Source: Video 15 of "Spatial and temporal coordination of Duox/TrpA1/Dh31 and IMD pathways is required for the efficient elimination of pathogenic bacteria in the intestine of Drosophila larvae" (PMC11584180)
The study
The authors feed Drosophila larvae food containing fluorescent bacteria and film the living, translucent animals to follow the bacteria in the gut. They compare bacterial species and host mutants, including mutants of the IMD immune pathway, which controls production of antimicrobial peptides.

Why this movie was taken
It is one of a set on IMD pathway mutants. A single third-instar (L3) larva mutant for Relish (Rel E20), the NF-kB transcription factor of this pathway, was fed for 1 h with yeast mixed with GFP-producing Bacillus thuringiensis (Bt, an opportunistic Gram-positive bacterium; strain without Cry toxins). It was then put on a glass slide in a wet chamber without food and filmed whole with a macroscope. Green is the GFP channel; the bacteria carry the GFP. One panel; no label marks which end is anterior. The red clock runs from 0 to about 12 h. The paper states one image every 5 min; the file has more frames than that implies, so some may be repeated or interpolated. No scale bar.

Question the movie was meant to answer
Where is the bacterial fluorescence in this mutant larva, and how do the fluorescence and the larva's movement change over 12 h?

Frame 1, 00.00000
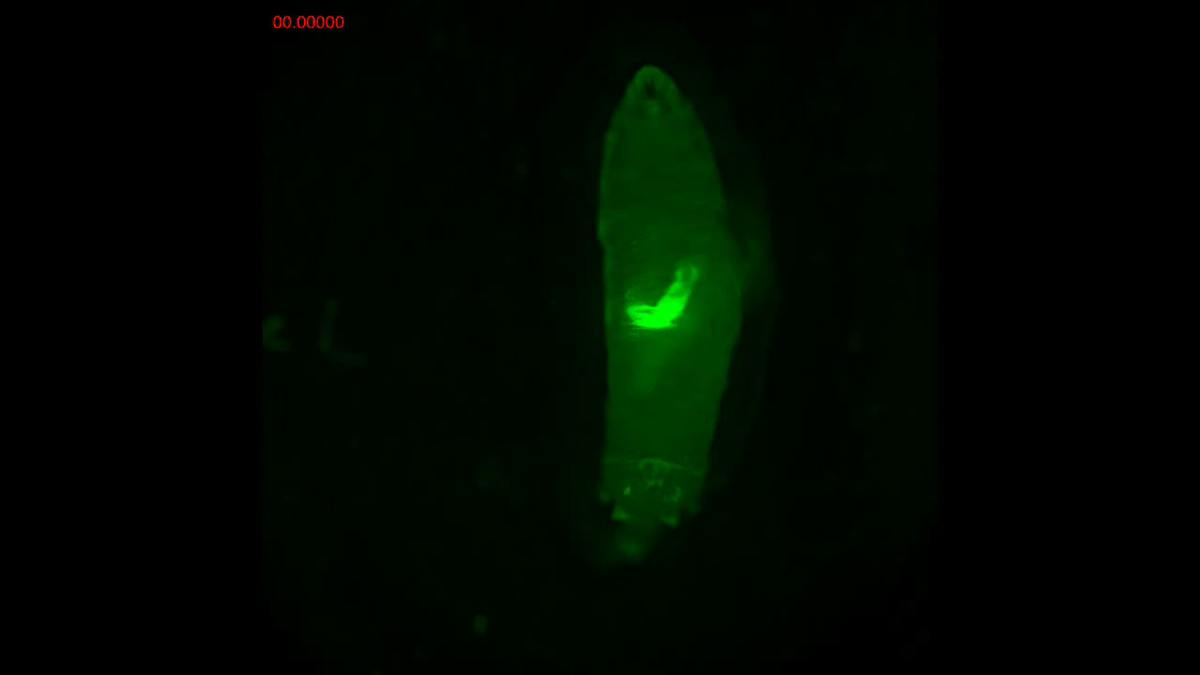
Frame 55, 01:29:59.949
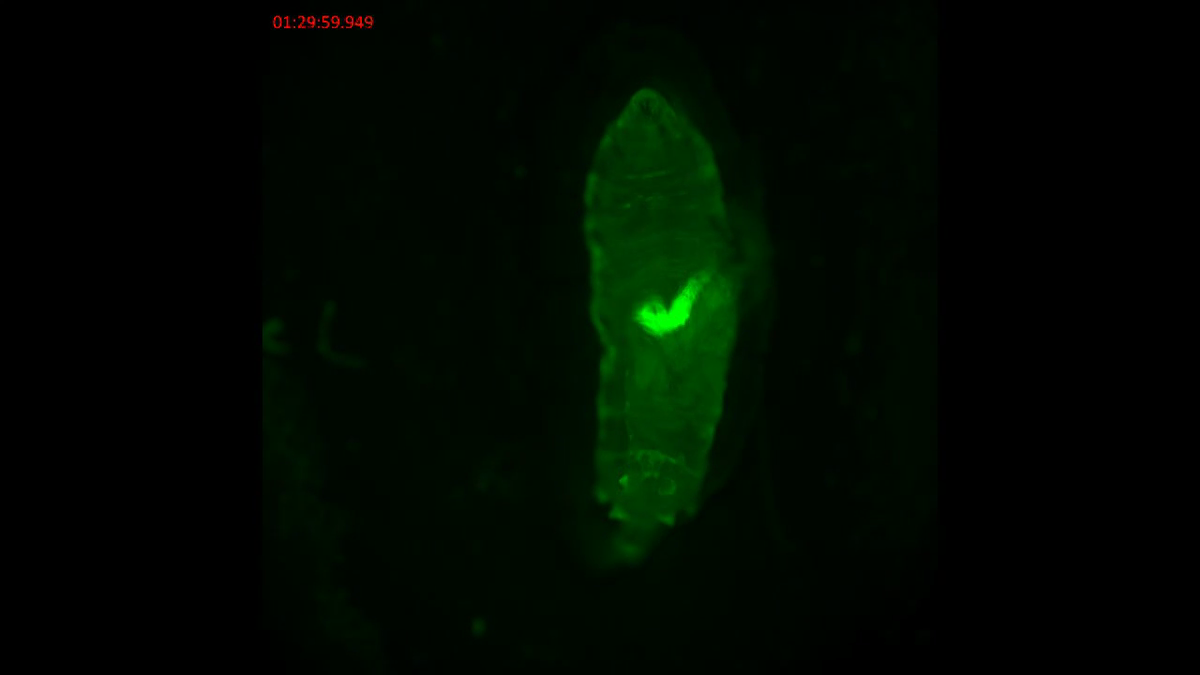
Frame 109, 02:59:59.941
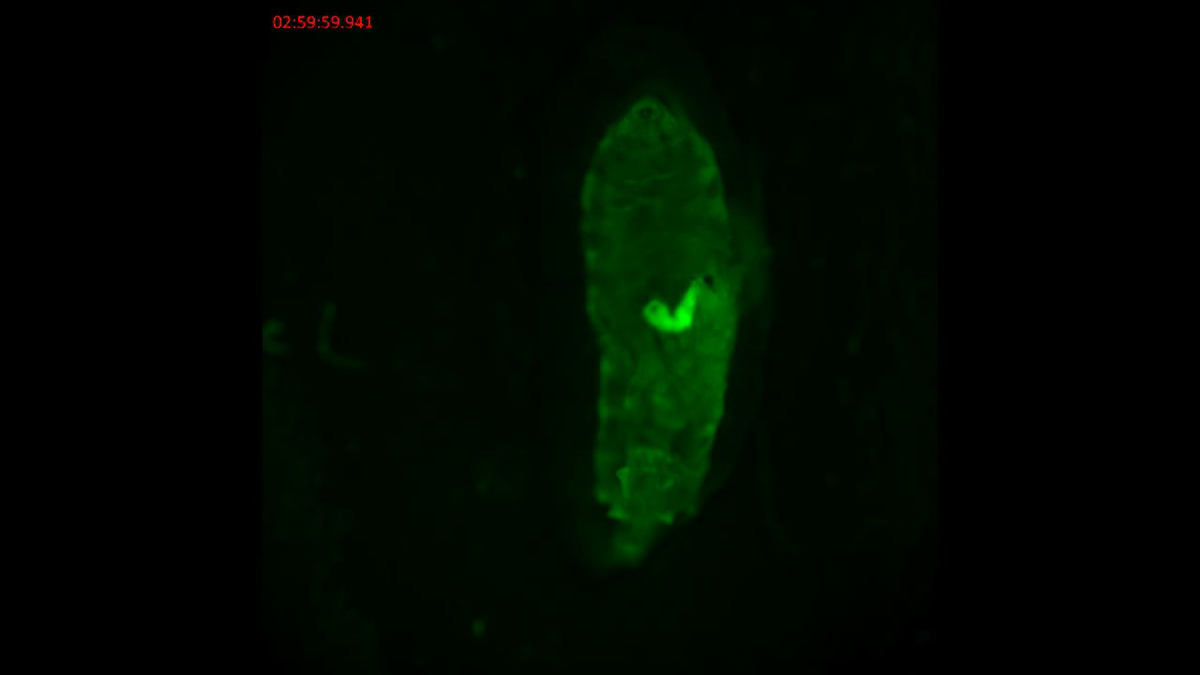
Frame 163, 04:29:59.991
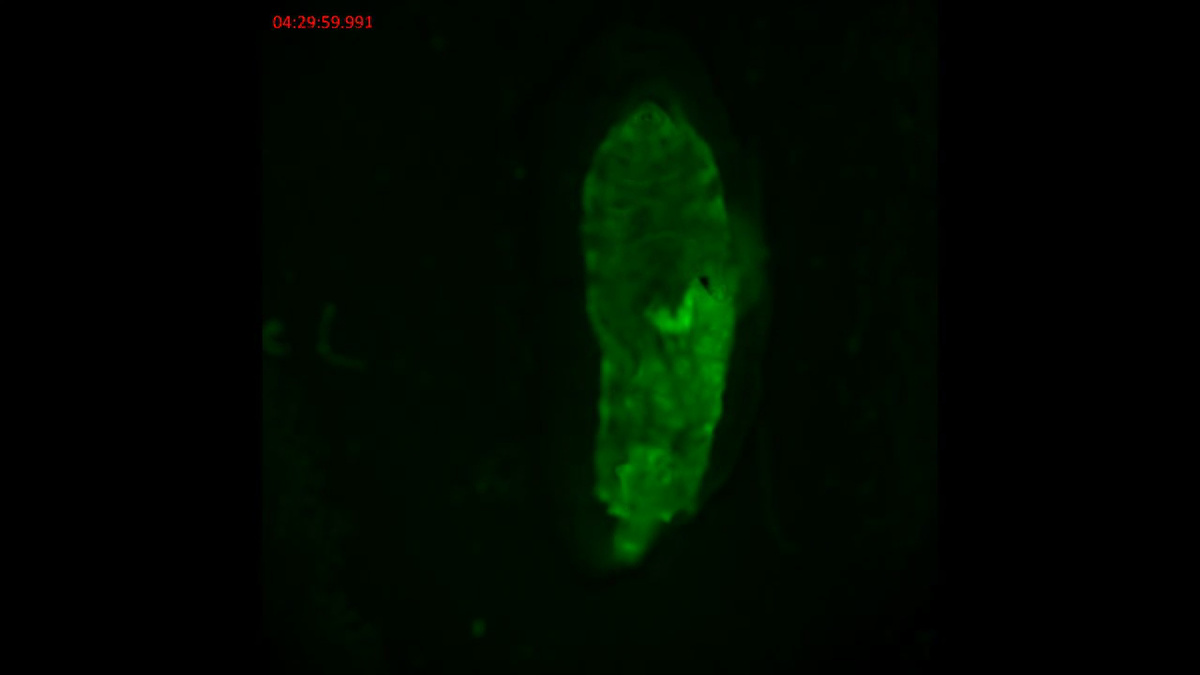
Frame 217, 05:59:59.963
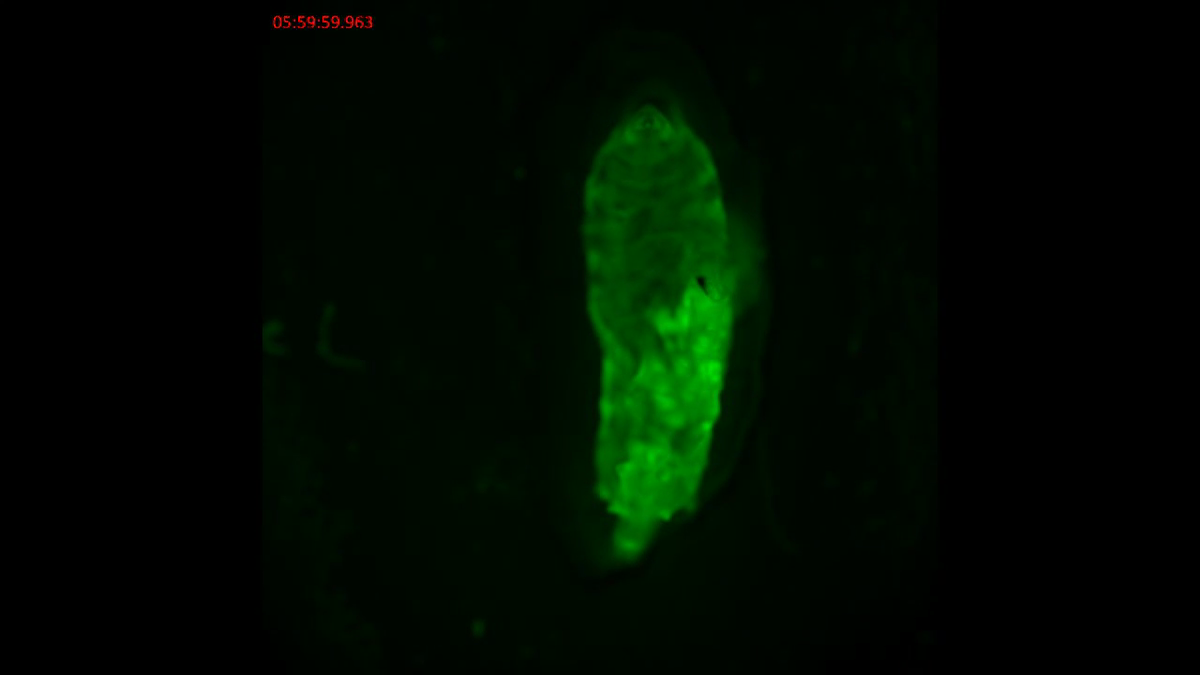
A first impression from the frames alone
The larva goes still about 2 h before any fluorescence spreads outside the Bt-filled gut segment. Seen: the last posture shifts come near 85 min, while GFP signal is still one compact mass. The rear half brightens clearly only from about 3 h 45 min. If death came from bacterial overgrowth in the hemolymph, spread should come first or together with it. The order suggests three options: a toxin or gut-wall failure acting from the lumen, an invisible early septicaemia, or a stress unrelated to Bt such as immersion or drying, with Bt then growing in a carcass. Only the order is observed; the cause is inference.

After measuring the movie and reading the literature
Mutant larva stills before its rear clearly brightens
One immune-deficient fly larva fed fluorescent Bt made its last detectable movement at about 70 minutes and its rear half clearly brightened only at about 3.5 hours, but this clean order was not matched in the three other mutants examined and a faint early leak could produce it.

The tests that would settle the cause are missing: no unfed or killed-Bt Relish larva was filmed, and nobody measured heartbeat, hemolymph bacteria or death in this animal. What can be judged is the order of events.

After removing repeated frames I tracked patches of the body at five-minute intervals. Movement decays over about 50 minutes and last exceeds one pixel at 70 minutes. The reader's 85-minute shift is at least partly stage drift. Heartbeat and sub-pixel twitches cannot be excluded. The rear clearly brightens at 210-225 minutes and the head at about 330. The order is therefore real in this larva for the rear half, with a gap of 2-2.5 hours. It is not true of 'any' fluorescence: a rim beside the gut arm and, slightly, the tail brighten during the first 70 minutes or so.

The order is clean in 1 of 4 IMD mutants. The PGRP-LC larva fed Bt also stills early, at 80 minutes, but its rear signal rises from 33 to 44 in the first hour, before stillness, and again much later. In both Ecc-fed mutants a modest rear rise precedes stillness at about 5 hours. The moving Bt control shows an early rise too, so such rises do not prove leakage. What repeats is early stillness in 2 of 2 Bt-fed IMD mutants, against movement to about 11.5 hours in 2 of 2 controls. All mutants move less than controls over the first hour, so restraint or prior sickness remains possible.

Even in this larva, order does not reveal cause. Diffuse rear signal must reach about 10% of visible gut signal to be detected. Flat-baseline fits double every 30-53 minutes and allow 1.4-10% to be outside, unseen, at 75 minutes; linear-baseline fits are mostly unstable. Early septicaemia predicts the same movie. The tail-to-front delay of 2-2.5 hours suggests growth without circulation, by inference; one early head block does not fit neatly. Dark spots near the gut mass follow stillness and cannot be shown to cause it.

The paper reports immobility and presumed death, shows this larva in Figure 7-supplement 2B, and finds no deaths among unexposed Relish larvae, but gives no timing in the passages read. Bt killing an insect and then living in its cadaver is known (PMC3325205). What is left is a timing in one larva, with toxin, early leak and handling unresolved. Fast heartbeat imaging, hemolymph plating before 75 minutes and unfed or killed-Bt Relish larvae would decide.

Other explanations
Probabilities overlap, as several can act together.
1. Invisible early septicaemia (about 35%). For: detection floor; early rim and tail rises; early posterior rise in PGRP-LC/Bt. Against: no hemolymph evidence; the moving Bt control rises similarly.
2. Lumen toxin or gut-wall failure with little escape at first (about 20%). For: stillness while the gut mass is intact. Against: dark spots, perhaps melanin, come after stillness and are of unknown depth and identity; PGRP-LC/Bt rises early.
3. Mounting stress, immersion, drying or earlier wound, with Bt growing in the carcass (about 30%). For: over the first hour, 4 of 4 mutants move less than 2 of 2 controls, so restraint or sickness may precede filming; a faint glow lies outside the right flank from the first image. Against: the first interval alone is close (1.51 against 1.91 px, control Bt); 2 of 4 mutants (both Ecc) later move more; unexposed Rel larvae had no deaths at 18 h (Fig 7D), though not filmed on a slide.
4. Reversible immobility rather than death (about 10%). Against: no recovery over 10 h.
5. Display or stage artefact for the main order (under 5%). Repeats removed; slide background 5.6 to about 9 counts; drift explains only the small 75-85 min shift.

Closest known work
PMC11584180 (source; opened): same larva; immobility and presumed death stated, order against body-wide fluorescence not analysed in the passages read.
PMC3325205 (Dubois 2012; opened in passages) is the nearest other paper: Bt 407 Cry- kills Galleria, then lives on the cadaver by a necrotrophic programme. Same: death followed by Bt in the carcass. Left as new: only the timing of stillness against visible spread in one Relish larva.
PMC7775485 (fliK; opened in passages): Bt407 injected by septic injury kills wild-type, deltaAMPs and relish adult flies alike, about 100% by 12 h. Differs: adults, injection.
PMC6571593 (search abstract only, not opened): PlcR toxins contribute to oral virulence in Galleria; a lead for the toxin option.

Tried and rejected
Abrupt death at 85 min: rejected; gradual decay, and slide marks shift at 75-85 min.
Frame repeats as false stillness: removed.
My first reading that PGRP-LC/Bt cleanly repeats the order: withdrawn; its posterior rises before stillness.
My first reading that Rel/Ecc shows almost no posterior rise: corrected; 31 to 38 before stillness.
Stillness as the norm on slides: 2 of 2 controls move about 11.5 h, but mutants start slower.
Order as proof against septicaemia: rejected by detection floor.
Linear-baseline fits: mostly unstable.
Movement test on synthetic shifts: detects 2 px, weak at 0.5 px.
Per-pixel onset map: contaminated near edges, not used.
Two scripts failed and were rerun.

